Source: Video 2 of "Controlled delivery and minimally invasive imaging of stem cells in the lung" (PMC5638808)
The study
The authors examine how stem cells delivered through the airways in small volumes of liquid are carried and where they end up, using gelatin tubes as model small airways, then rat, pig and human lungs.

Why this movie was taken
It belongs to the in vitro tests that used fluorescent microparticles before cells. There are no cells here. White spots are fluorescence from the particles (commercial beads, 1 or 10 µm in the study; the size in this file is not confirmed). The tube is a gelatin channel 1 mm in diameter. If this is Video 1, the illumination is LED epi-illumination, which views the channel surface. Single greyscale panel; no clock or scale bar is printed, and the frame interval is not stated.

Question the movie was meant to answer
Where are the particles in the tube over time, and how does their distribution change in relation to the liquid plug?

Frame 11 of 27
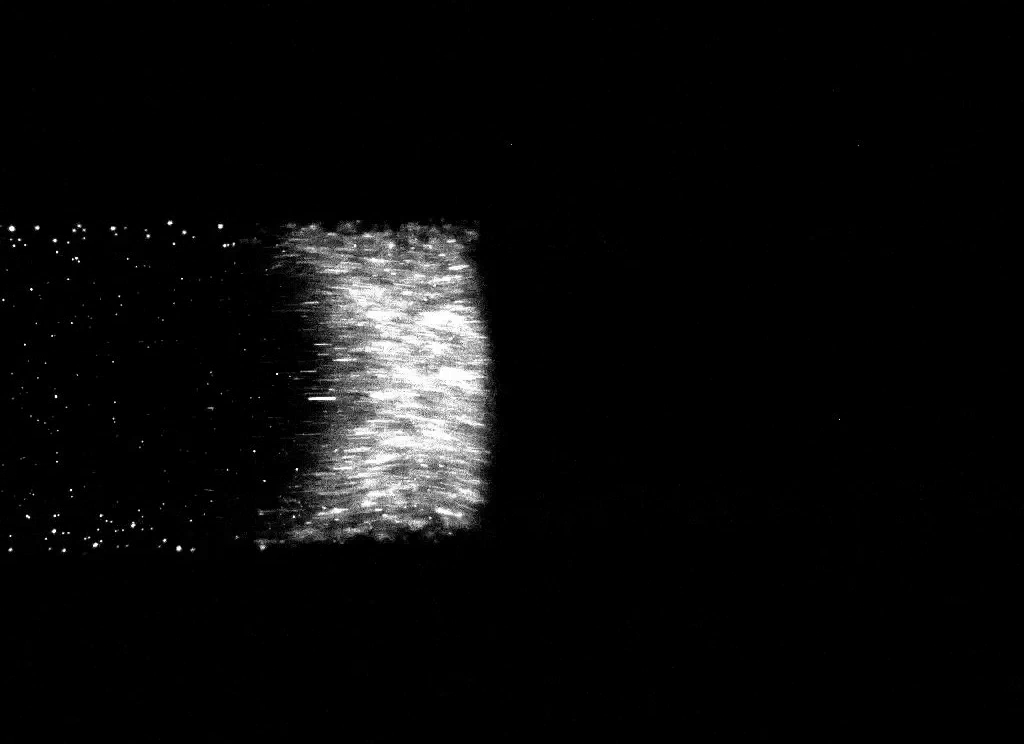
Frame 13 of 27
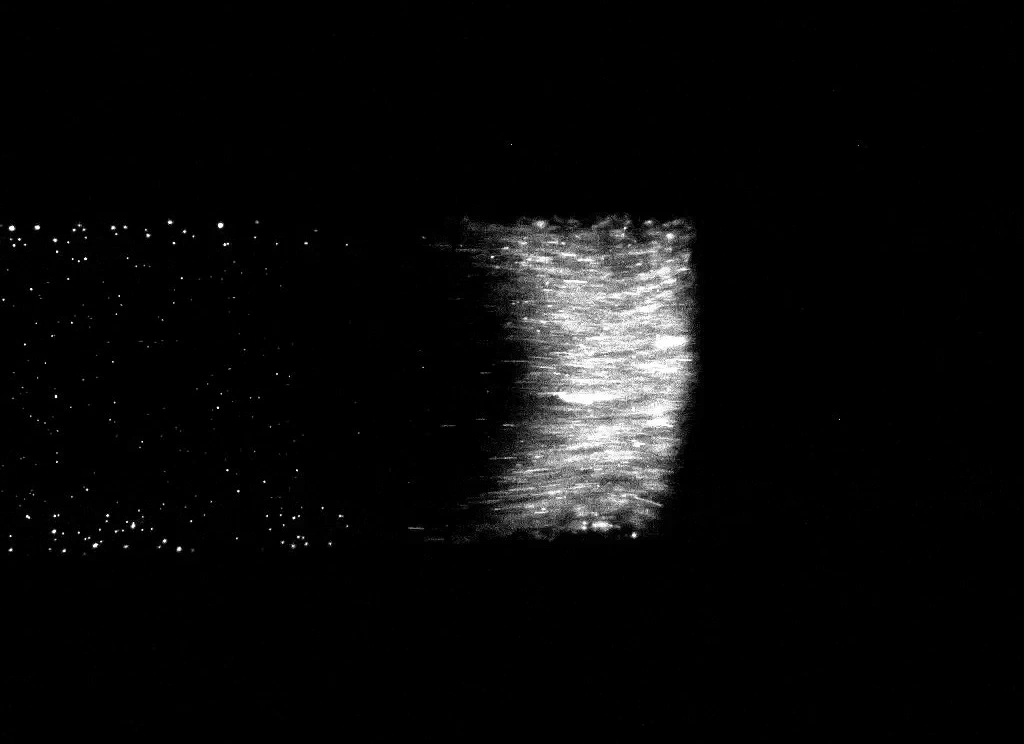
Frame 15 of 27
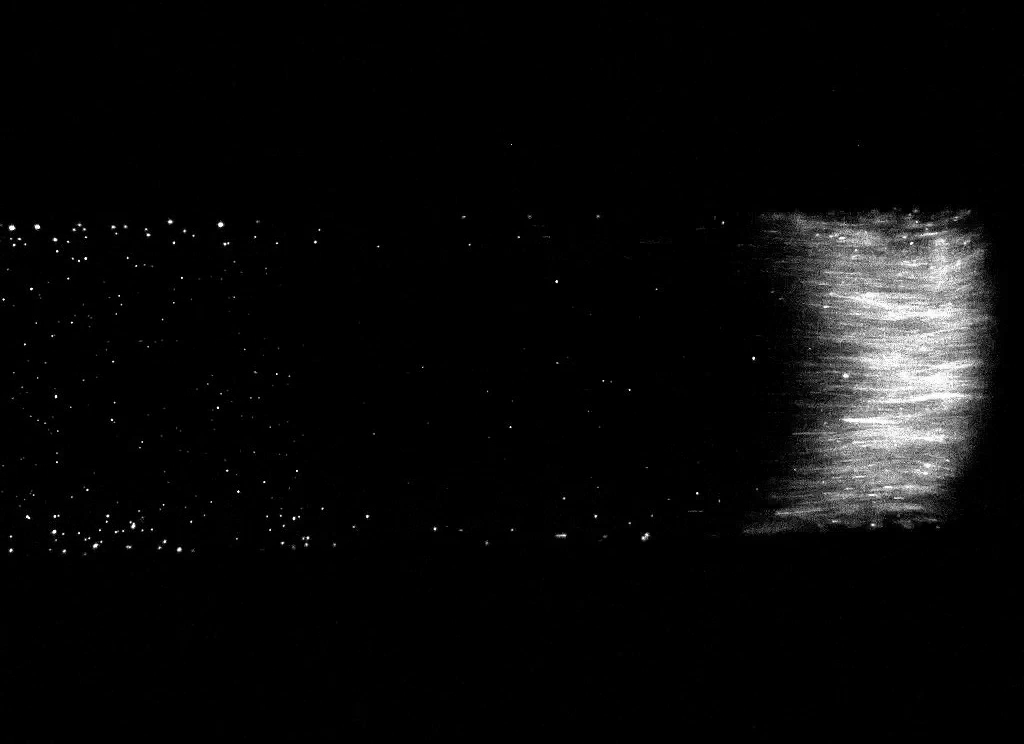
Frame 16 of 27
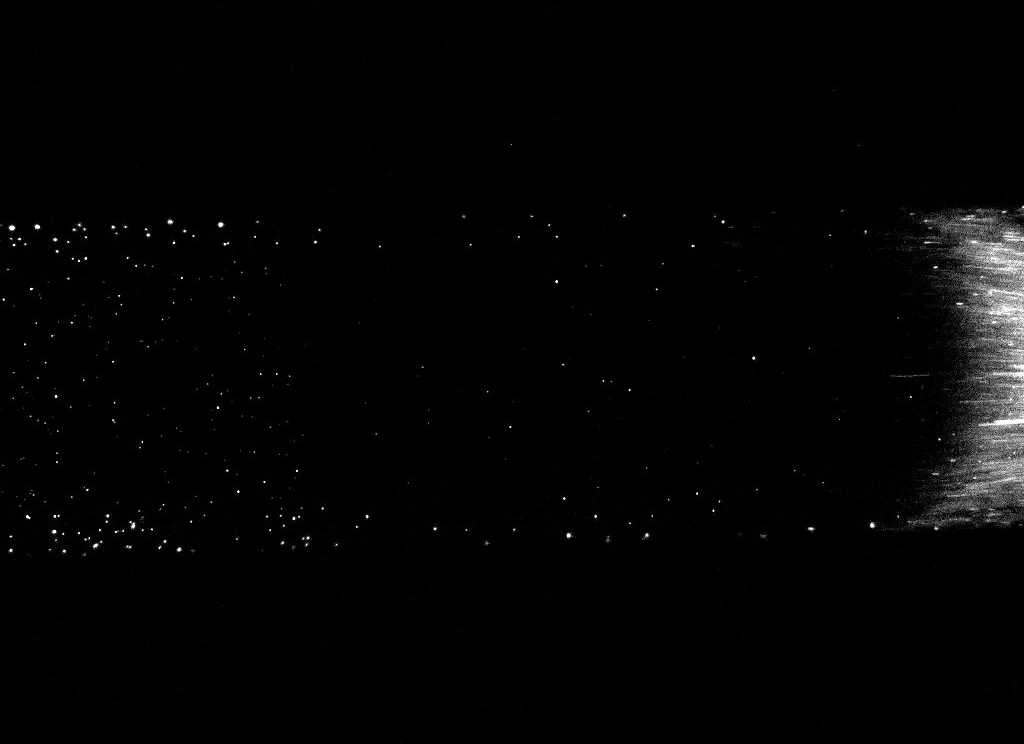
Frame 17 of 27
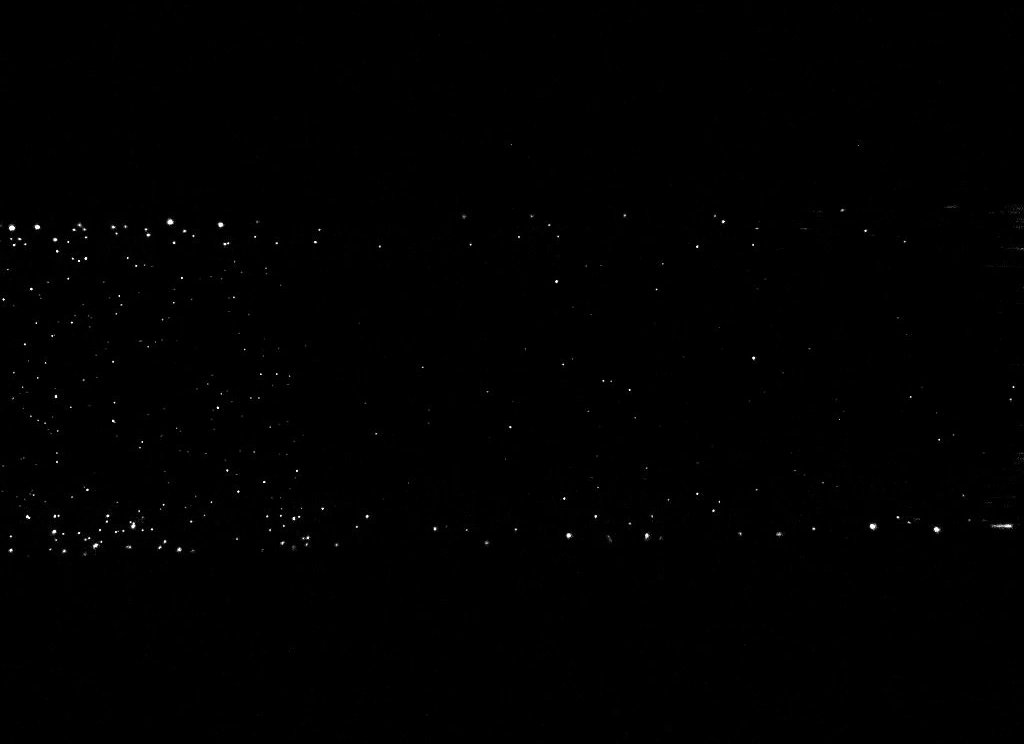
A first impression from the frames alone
The bead deposit keeps a footprint of the plug's first position. Seen: bead density falls about fourfold at the original leading contact line, then stays low and fairly even although the plug more than doubles its speed. At least one bright side-wall bead inside the footprint appears in the same place from frame 1 to frame 17, so part of the deposit was attached before the plug left. Established: film thickness is expected to rise with plug speed, which alone would give more deposit downstream. Inference: dwell time, sedimentation onto the wall while waiting, or the earlier filling step sets retention more than speed does.

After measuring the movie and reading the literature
Beads mark where the liquid plug waited
When one bead-filled drop is pushed along a soft gelatin tube, it leaves about four times more beads where it first sat than along the rest of its path, and at least a third of those beads were already in place before it moved.

The decisive experiments, varying the rest time with the same filling and speed, cannot be done on this single movie of one plug. What follows shows where beads lie and when some were present, not why.

A liquid plug carrying fluorescent beads rests in a gelatin tube, then is pushed to the right. The file is very probably Video 1, since the file listed under that name shows a pig lung.

The deposit has a sharp edge: about 79 beads per 100 px where the plug first sat, 11 just beyond, 21 further on, with the best break at x=310 px. That is where the front stood at first, to within about 25 px. The step survives every detection threshold tried. 'About fourfold' is right; 'fairly even' is not, because downstream density nearly doubles as the plug accelerates (p=0.0095), as a thicker film would give.

Speed does not make the step. Inside the footprint the rear goes from 24 to 71 px per frame with little change in density; in the next interval, at 95, density falls nearly sixfold.

Some beads were there first. Direct matching found hardly any, because the tube image is about 3% narrower early on. Once corrected, 86 of 241 footprint beads are in place in at least four of frames 1-5, against 4 by chance; near the front, where the liquid is thin, 33 of 46 against 0.6. The other 155 were not found. Dense liquid hides beads: the same front zone yields only 12 of 46 once the plug covers it. So the majority claim is an extrapolation.

Other measurements count against a simple story. The plug shortens from 213 to 178 px exactly while its rear crosses the footprint, so shedding at start-up may add beads. Most beads seen at the plug's edges in frame 1 did not stay. The lower wall band holds more beads than the upper, 54 to 32, although the paper's 680-minute settling time and Fig. 4a make settling of 1-um beads unlikely.

Best reading: beads present on the wall before the push make much of the footprint (0.75), with a sparser set left by the film. Rest and filling cannot be separated: rest time is not given and the deposit runs off the left edge.

The paper reports film deposition, speed and settling of cells, but no footprint in the parts I read. The nearest opened result is bacteria resisting a passing bubble better after longer growth (PMC5460265). What is left is an ordinary mechanism in a new setting, with a practical point for dosing still to be tested with cells.

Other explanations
1) Filling pass: beads laid on the wall as the plug was introduced. For: the deposit runs undiminished to the left frame edge. Against: nothing in the movie. 0.4, within the pre-attached reading. 2) Shedding during start-up: plug length falls from 213 to 178 px in frames 6-10 and total brightness from 11227 to 8547 (thousands), while the rear crosses x=70-243, i.e. the footprint; length is then steady (173-181) from x=243 on, which fits this rival. Against: 86 beads were there earlier, and the final footprint signal is only about 2% of the plug's (saturated, so rough). The shortening may be a change of meniscus shape (inference). 0.15. 3) Gravity settling: the paper gives 0.0245 um/s, about 680 min to cross the tube, and 1-um beads still suspended at 10 min (Fig. 4a). Against that, the lower footprint band has 54 beads and the upper 32 (29 and 21 downstream; bands cover unequal wall, image orientation to gravity not stated), and bead size here rests on the caption. 0.06. 4) Film thickening with speed: predicts the opposite step, may explain the later 1.9-fold rise; 0.02 for the step. 5) Coffee-ring deposit at the contact line: density is flat up to the line; 0.03. 6) Detection artefact: step at all thresholds; 0.02. 7) Dry versus pre-wetted wall changing what the film leaves: not testable here; 0.1.

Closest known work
PMC5460265 (nearest, opened, passages): a long air bubble passing over bacteria removes fewer after longer growth (4 h coverage 31.6 to 12.7%, 12 h almost unchanged). Same: attachment made before a meniscus passes governs what remains. Different: living biofilm, hours, glass microchannel patches. PMC5638808 (source, opened): same movie; settling of cells and speed, no footprint. PMC9192781 (opened, passages): particle entrainment set by film thickness, and lists dwelling time among dip-coating parameters studied; external rod, heavy particles. What is left as new: a sharp axial step at a plug's first resting place for beads in a gelatin tube. The search covered only open titles and abstracts, so absence in print is weak.

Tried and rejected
Direct matching to frames 1-5 gave 5-7%, which argued against pre-attachment; uniform shifts helped only at the front. A 3% scale across the tube, relaxing to near zero by about frame 15, restored matches. It also applies to beads already uncovered, so it is not simply refraction by the plug; its cause is unknown (pressure widening of the soft tube is a guess). A speck outside the tube stayed still, but it may lie on the optics. Coffee-ring band: not seen. My first draft said plug shortening happens mainly away from the footprint; a check shows it happens while the rear crosses it, so the shedding rival was raised from 0.05 to 0.15. The draft also said downstream beads generally go on drifting; a clear shift (median 2.3 px, frame 18) is seen only at x=900-1020, among the half of 24 beads matched; at x=700-900 the median shift is near zero.

